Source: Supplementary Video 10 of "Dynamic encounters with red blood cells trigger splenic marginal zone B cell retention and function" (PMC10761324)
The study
The authors study how marginal zone B cells of the mouse spleen sense blood flow, focusing on the adhesion receptor CD97 and its ligand CD55, which is carried by red blood cells. In cultured cells, they use an optical trap to apply force to CD97 through CD55-coated beads.

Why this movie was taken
It is the second example for the T419G mutant of CD97, which reaches the cell surface but cannot undergo its normal self-cleavage; other movies show wild-type CD97 and another mutant. A HEK293T cell expresses CD97 T419G–Scarlet (displayed green) and an anillin–GFP reporter of active RhoA (displayed blue). A trapped bead (2.2 µm) touched the cell for about 30 s, then was pulled away at 2 µm per s. The bead has no colour label. White circle: pulling area. Blue arrowhead: pulling point; it appears when pulling starts and disappears when it ends. Single panel; printed clock 0:00.00 to 0:22.50 (min:s). Scale bar 5 µm.

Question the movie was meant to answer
Does the active RhoA signal at the bead site change when the bead is pulled, and if so, when and how?

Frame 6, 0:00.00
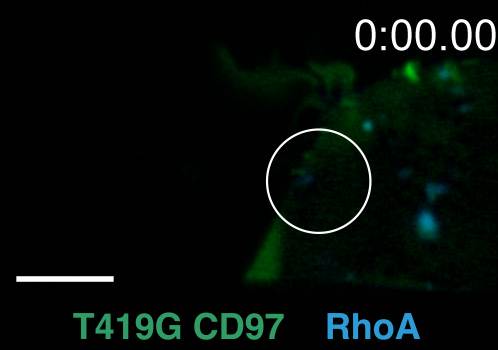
This HEK293T cell carries a force-sensing pathway borrowed from the spleen, where CD97 on marginal zone B cells binds CD55 on passing red blood cells. CD97 is an adhesion GPCR. Normally it cuts itself near the membrane, but its two parts stay attached without a covalent bond. In the usual model for this family, a pull on the ligand-bound outer part frees it and exposes a tethered agonist, and CD97 can then signal through Gα12/13 and Rho exchange factors to load RhoA with GTP. T419G blocks the cut, so the outer part should stay covalently tethered under load. The experiment asks whether force can still change RhoA activity. The anillin reporter should gather where RhoA-GTP is present at the membrane.

The cell is now at its pre-pull baseline, since no pulling arrowhead is shown, although the unlabelled bead has probably already been in contact for about 30 s. CD97 T419G spreads thinly over the cell and marks its thin edge projections, in line with surface delivery. The reporter is already patchy, with its strongest spots deeper in the cell and one faint patch at the margin inside the pulling area. Those spots may be local RhoA activity or reporter aggregates, so the faint edge patch is the baseline to compare against.

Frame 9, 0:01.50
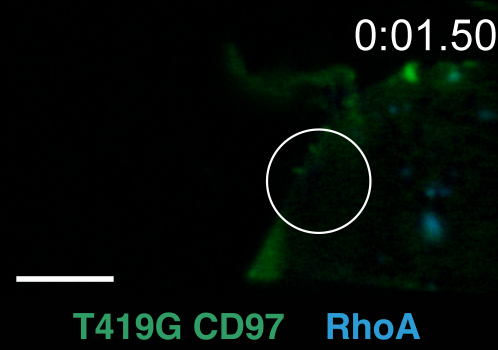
The cell is still in its pre-pull state, with no arrowhead shown, so these changes are its own background activity and not a response to force. The anillin reporter turns out to be a mix of stable and mobile spots. The large deep spot and the one at the upper margin persist, but a bright punctum just inside the cell near the pulling area shifts toward the margin within half a second, then dims and is lost. Another travels about a micrometre deeper into the cell. Such speed, and some overlap with CD97, suggests that these are small vesicles or clusters carried by motors, or drifting out of focus, rather than fixed zones of RhoA-GTP.

The edge patch inside the pulling area holds its brightness through 0:01.00, then drops within half a second to about a third of its peak and smears into a faint strip along the margin, so it was not a steady baseline as I suggested. Such a loss could be a RhoA-GTP patch dispersing or a cluster leaving focus. A later rise here should last longer than this patch to count as RhoA activation. CD97 T419G keeps its distribution, with only slight reshaping of the upper projection.

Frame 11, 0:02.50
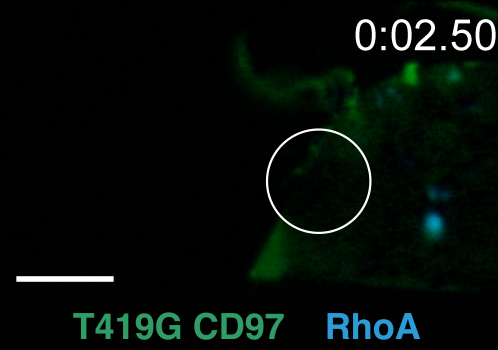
The cell is still unpulled, with no arrowhead shown, and the membrane inside the pulling area now sits at a quiet baseline: the last trace of anillin reporter at this edge is gone by 0:02.00 and does not return. Contact with the bead, if it is still touching, is therefore not sustaining detectable RhoA-GTP there.

Elsewhere the reporter stays busy. Small puncta beneath the upper margin travel roughly a micrometre toward the edge in one second, a speed that fits motor-driven vesicles, while a faint punctum deeper in the cell nearly disappears. The large deep spot becomes brighter and more compact, probably because a cluster is gathering or moving into focus; local RhoA activation cannot be excluded. This spot can brighten strongly without force, so only a rise at the bead site would be informative.

CD97 T419G stays on the margin, where its tiny edge protrusions and the upper projection flex slightly.

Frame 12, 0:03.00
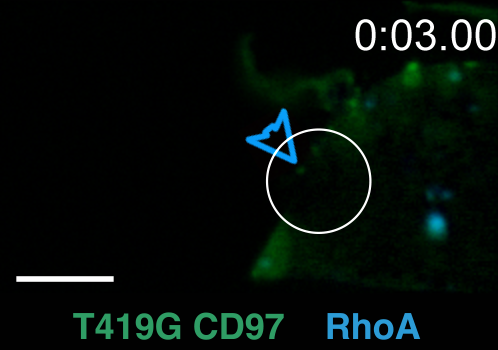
Force now reaches the cell: the arrowhead marks the start of the pull, so the bead should be loading any CD97 T419G–CD55 bonds at the edge. At 2 µm per s it can have moved no more than about 1 µm since the last frame. The membrane at the pulling point shows no anillin reporter, as before, so RhoA-GTP has not detectably risen there. This is too early to call the mutant unresponsive, because G protein and exchange factor activation, then reporter recruitment, would probably take seconds.

CD97 T419G still sits in small spots on this edge, one just beside the pulling point. They neither gather nor stretch outward beyond their earlier flexing, so no tether is visible.

A reporter punctum appears in the cell's lower corner, about 5 µm from the pulling point. That distance, and the sudden appearances seen before force, favour a vesicle or cluster entering focus over a response. The puncta beneath the upper margin likewise keep rearranging.

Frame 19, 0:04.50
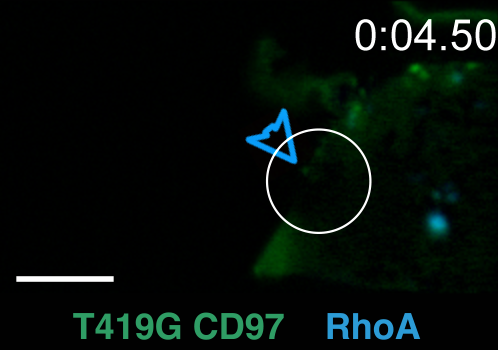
The cell is still under pull, but the membrane at the pulling point shows no detectable anillin reporter. At 2 µm per s the bead could be about 3 µm away by now, so any CD97 T419G–CD55 bonds should have been loaded or already broken. The small CD97 T419G spot there moves inward only a few tenths of a micrometre, and no tether follows the bead. The bonds may have ruptured, or a thin tether may be too dim to see.

The clearest reporter change is near the base of the upper projection, almost 4 µm from the pulling point. There a punctum drifts about a micrometre toward the edge and brightens as it meets a CD97 T419G cluster. Because it was already present and moving, it probably reflects continuing traffic, though a remote RhoA response is possible. The lower-corner punctum shifts inward and is gone by 0:04.00, which supports a mobile vesicle or cluster rather than sustained activation.

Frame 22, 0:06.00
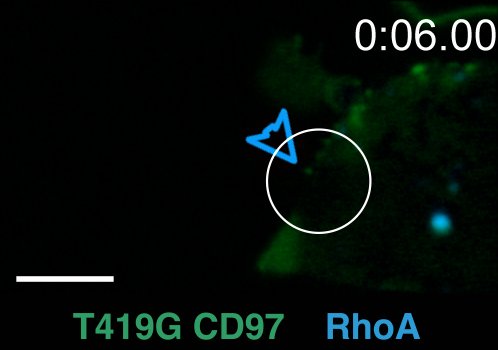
The membrane at the pulling point still shows no detectable anillin reporter, about three seconds into the pull, when the bead could be roughly 6 µm away. If CD97 T419G was loaded, it has not yet produced visible local RhoA activation, though a slower response remains possible.

The reporter punctum near the base of the upper projection now leaves the CD97 T419G cluster. It jumps about 0.7 µm along the margin by 0:05.50, then sits dimly at the pulling area's rim, about 3 µm from the pulling point. The cluster stays behind, so their overlap was probably a brief encounter between separate structures. In the lower corner a punctum returns at 0:05.00 and is gone again half a second later, as mobile bodies crossing the focal plane would do; a RhoA-GTP zone spreading from the pull should not blink like this.

The upper projection unfolds from a hook into a broader sheet while its outer edge draws back about half a micrometre, resembling ordinary ruffling. The small CD97 T419G spot at the edge shifts inward slightly, but the lower corner and deep reporter spot do too, suggesting slight whole-cell movement or stage drift rather than local recoil.

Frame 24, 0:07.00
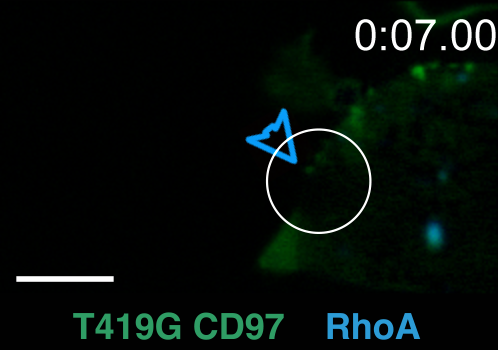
The membrane at the pulling point still gathers no detectable anillin reporter about four seconds into the pull, when the bead could be roughly 8 µm away. CD97 T419G has therefore not produced visible local RhoA activation so far. The reporter punctum at the pulling area's rim slips slightly inside and fades almost to background by 0:07.00, so it behaves like a passing vesicle or cluster rather than a growing RhoA-GTP zone.

Deeper in the cell, the large reporter spot moves about 0.7 µm toward the lower side, dimming and elongating, while its smaller neighbour moves a similar distance toward the upper margin. The edge barely shifts, so the earlier suggestion of whole-cell or stage drift does not explain this movement; these are probably separately carried bodies, and the dimming may partly be loss of focus.

The upper projection narrows again to a pointed tip, and a hollow about 1 µm wide at its base becomes clearer, possibly a fold or forming vacuole in ruffling membrane.

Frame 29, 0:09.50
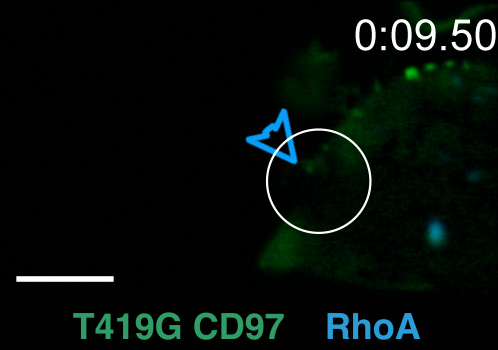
The membrane at the pulling point still lacks a sustained RhoA-GTP zone about 6.5 s into the pull, with the bead possibly 13 µm away. Faint anillin reporter near the inner rim of the pulling area at 0:07.50 does not build, so it is no more than the flicker seen before force. The small CD97 T419G spot there stays put, giving no sign of a tether or local contraction.

Deeper in the cell, the small reporter punctum barely moves until 0:08.00, then travels about 1.3 µm inward in one second and slows. This stop-and-go run fits motor-driven cargo, while the large spot has settled.

The CD97 T419G cluster at the base of the upper projection disperses to a small remnant, and the projection fades and draws back by up to a micrometre. The hollow loses its closed outline, making a transient membrane fold more likely than the vacuole I suggested. Along the upper margin, CD97 T419G resolves into a row of spots, perhaps small protrusions or membrane folds.

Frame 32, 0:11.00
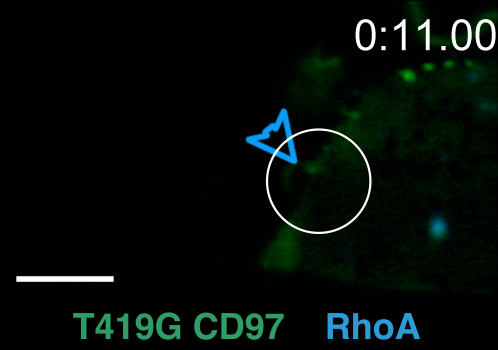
The membrane at the pulling point still recruits no detectable anillin reporter about 8 s into the pull, with the bead possibly 16 µm away. If CD97 T419G was loaded, it has not produced visible local RhoA-GTP, even after the few seconds I expected signalling and recruitment to need.

CD97 T419G itself does change there. Its edge spot brightens and broadens by 0:10.50, and a curved strand about 1.5 µm long becomes visible about a micrometre outside it, following the margin around a dark gap. The strand does not stretch along the pull, so a thin membrane fold or the rim of a small bleb seems likelier than a tether, though a relaxing tether remnant is possible. Just inside the upper part of the pulling area, diffuse CD97 T419G also begins to rise, next to the receptor-rich membrane at the base of the withdrawing projection; membrane may be spreading from there along the margin.

Elsewhere the reporter behaves as it did before force. The small deep punctum moves a few tenths of a micrometre farther inward, then is lost by 0:10.50, while one beneath the upper margin slides along it, away from the pulling site. The large spot becomes rounder but barely moves. This again fits cargo traffic and focus changes, not RhoA activation spreading from the bead site.

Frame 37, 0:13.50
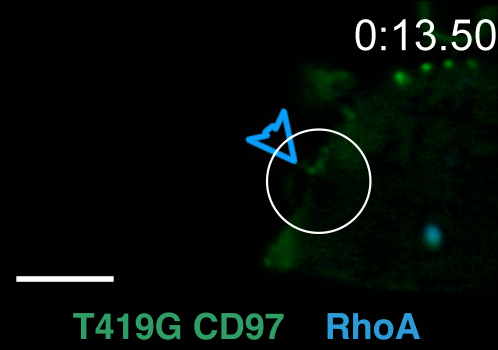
The membrane at the pulling point still gathers no RhoA-GTP zone about 10.5 s into the pull, with the bead possibly 21 µm away. By then any CD97 T419G–CD55 bonds have probably broken, although this bond is thought to resist force well (PMC8191316) and a tether too thin to see cannot be excluded. A delayed RhoA response remains possible, and none is visible.

The main change is in the receptor: diffuse CD97 T419G just inside the upper pulling area reaches almost twice its level before the pull's ninth second, while the deeper cell barely changes. The anillin reporter shows only a trace of haze in the same place, no more relative to CD97 T419G than in the receptor-rich lower corner, so it is probably bleed-through or thicker membrane.

The CD97 T419G spot draws out into a short line along the margin. The strand outside it grows along the margin to nearly 2 µm by 0:12.00, then starts to dim; growth along the edge rather than along the pull favours a membrane fold or small bleb over a tether. The upper projection loses its dim lower part and its remaining sheet shifts about a micrometre toward the cell. Along the upper margin, the row of CD97 T419G spots mostly holds position, as anchored protrusions or folds would.

Reporter puncta there dim and shift within a second, while the large deep spot drifts about half a micrometre toward the lower side, resembling the pre-pull traffic.

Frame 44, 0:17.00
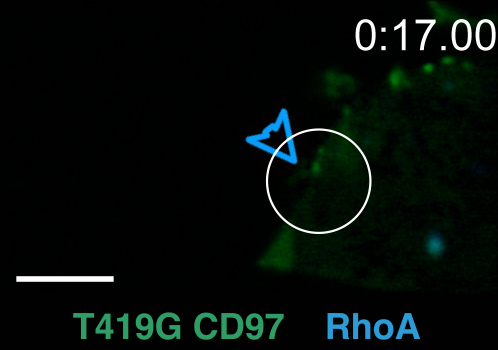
The membrane at the pulling point still gathers no detectable anillin reporter about 14 s into the pull, when the bead could be roughly 28 µm away. A delayed RhoA response to CD97 T419G loading is becoming less likely. A faint reporter speck appears at the pulling area's far rim by 0:16.00 and lies just outside it at 0:17.00, nearly 4 µm from the pulling point. It shifts by up to about 0.7 µm between frames and does not spread, so it is more like a small mobile body than an activation zone.

The short CD97 T419G line at this edge gathers into a compact spot by about 0:16.00, at the inner end of the line, leaving a faint stub that points outward where the strand had been. A small membrane fold rounding up is likelier than contraction. Diffuse CD97 T419G just inside the upper pulling area keeps rising as it thins slightly nearer the projection's base, which suggests receptor-rich membrane shifting along the margin rather than new RhoA signalling. The upper projection's outer side draws back about a micrometre, while the lower corner extends by only about a quarter of a micrometre. Opposite movements at the two corners suggest ordinary edge remodelling, not cell-wide contraction.

The large deep reporter spot drifts another half micrometre toward the lower side and dims, while a faint punctum persists beneath the upper margin. Neither is centred on the bead site.

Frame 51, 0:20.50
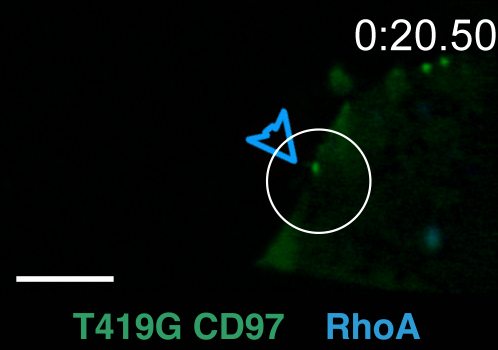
The membrane at the pulling point still gathers no sustained anillin reporter about 17.5 s into the pull, when the bead could be roughly 35 µm away, so a delayed local RhoA response to CD97 T419G loading looks still less likely. The reporter speck just outside the pulling area holds until 0:17.50 and has left that place by 0:18.00, when a similar speck sits more than a micrometre deeper in the cell. It may be the same vesicle moving on; either way it neither spreads nor approaches the bead site.

The compact CD97 T419G spot holds its place and brightens by almost half as its fainter neighbour fades, so receptor-bearing membrane is still gathering there without RhoA-GTP, and the bead-site edge is neither recoiling nor visibly contracting. Farther up, the upper projection's remnant rounds up and narrows, while the CD97 T419G cluster beside it dims and spreads, consistent with membrane folds relaxing or leaving focus.

The large deep reporter spot reverses its drift, moving about 0.4 µm toward the upper margin. The punctum beneath that margin dims and travels about 1.6 µm inward by 0:19.50, its steps joining into one path, so this is probably one carried body. This resembles the pre-pull traffic.

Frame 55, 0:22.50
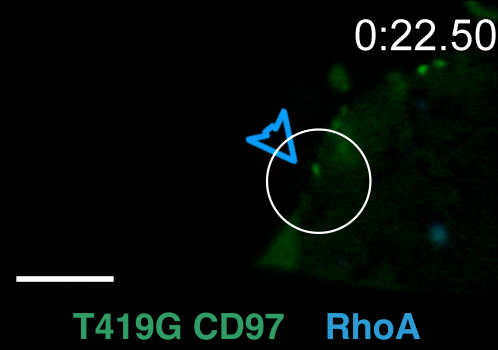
The bead-site membrane ends the recording without a detectable RhoA-GTP zone: no anillin reporter gathers at the pulling point by 0:22.50, about 19.5 s after the pull began. In this cell, pulling on uncleavable CD97 T419G has produced no visible local RhoA response, early or delayed. In the study's two wild-type examples, reporter spots appear in the pulling area about 2 s after the arrowhead, so the wait here was long enough to see a response of that kind. This fits a need for cleavage, so that force can release the outer part and expose the tethered agonist. One cell cannot establish that, however, and the unlabelled bead leaves bond formation and the force reached unconfirmed.

CD97 T419G's compact edge spot dims slightly in place, while the diffuse CD97 T419G just inside the upper pulling area gathers into a brighter patch and small spots emerge along the adjoining margin. With no matching reporter rise, this is probably membrane folding or a focus change. The large deep reporter spot moves another 0.4 µm away from the bead site, continuing its background wandering.

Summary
CD97 is an adhesion GPCR that, in the usual model, turns a pull on bound CD55 into Gα12/13 signalling and RhoA-GTP when its outer part is freed. T419G blocks self-cleavage, so that part should stay covalently attached. Before the pull, CD97 T419G marked this HEK293T cell's edge and projections. The anillin reporter sat in moving puncta and one large deep spot, probably vesicles or clusters rather than fixed RhoA-GTP zones. A reporter patch at the bead site held until 0:01.00 and was gone by 0:02.00, before any pull.

The arrowhead appeared at 0:03.00 and remained at 0:22.50, but the bead-site membrane gathered no lasting reporter. Elsewhere, puncta kept moving, much as before force. CD97 T419G did rearrange: a curved strand appeared outside the bead-site edge from about 0:10.00 and faded after 0:13.50, diffuse receptor roughly doubled just inside the upper pulling area from about 0:09.50, and an edge spot near the pulling point became compact and bright from about 0:16.00. The upper projection, already drawing in before the pull, withdrew to a small remnant. No membrane tether was convincingly seen.

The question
The bead site showed no detectable, sustained rise in active RhoA after the pull. The membrane there was free of reporter from 0:02.00, stayed so at pull onset (0:03.00), and reporter at the pulling point never exceeded about a fifth of the early patch's peak through 0:22.50. Brief puncta near the inner rim at 0:06.50 and 0:07.50 did not build.

For this cell the movie answers clearly, within the reporter's sensitivity, for about 19.5 s. In the two wild-type examples, reporter appears in the pulling area about 2 s after the arrowhead; in the other T419G example, none builds over two pulls. The difference fits a need for cleavage. Independently, mechanical stimulation of CD97 recruits β-arrestin 2 only when the cleavage site is intact, although a protease can activate the receptor without that cleavage (PMC12384904). The movie answers only partly why: the unlabelled bead leaves CD55 bonding and force unconfirmed, the cells are few, and a later response is unrecorded.

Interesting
First, CD97 T419G gathers at the bead-site edge without RhoA-GTP. The edge spot ends almost three times brighter and about 0.8 µm farther inward than at 0:03.00, but it may not be one structure throughout, and much of the early shift is shared by the lower corner, which was already moving inward before the pull. Receptor might cluster under force, or membrane from the projection's base might spread along the margin and fold. Confidence in the gathering is fair, in its cause low. Test with a membrane dye and uncoated beads.

Second, the upper projection's outer edge withdraws steadily at roughly 0.2–0.3 µm per s, starting before the pull, with no clear change at its onset. This makes ordinary ruffling likelier than a force response. The retraction is clear, its cause uncertain. Compare unpulled cells and image actin and Rac activity.

Third, the reporter puncta become fewer and the large deep spot ends at about 40% of its starting signal. Bleaching or focus loss is likeliest; falling RhoA activity is possible. A weak late response would therefore be harder to see. Test with unpulled controls, a RhoA-binding-deficient reporter and z-stacks with a vesicle marker.

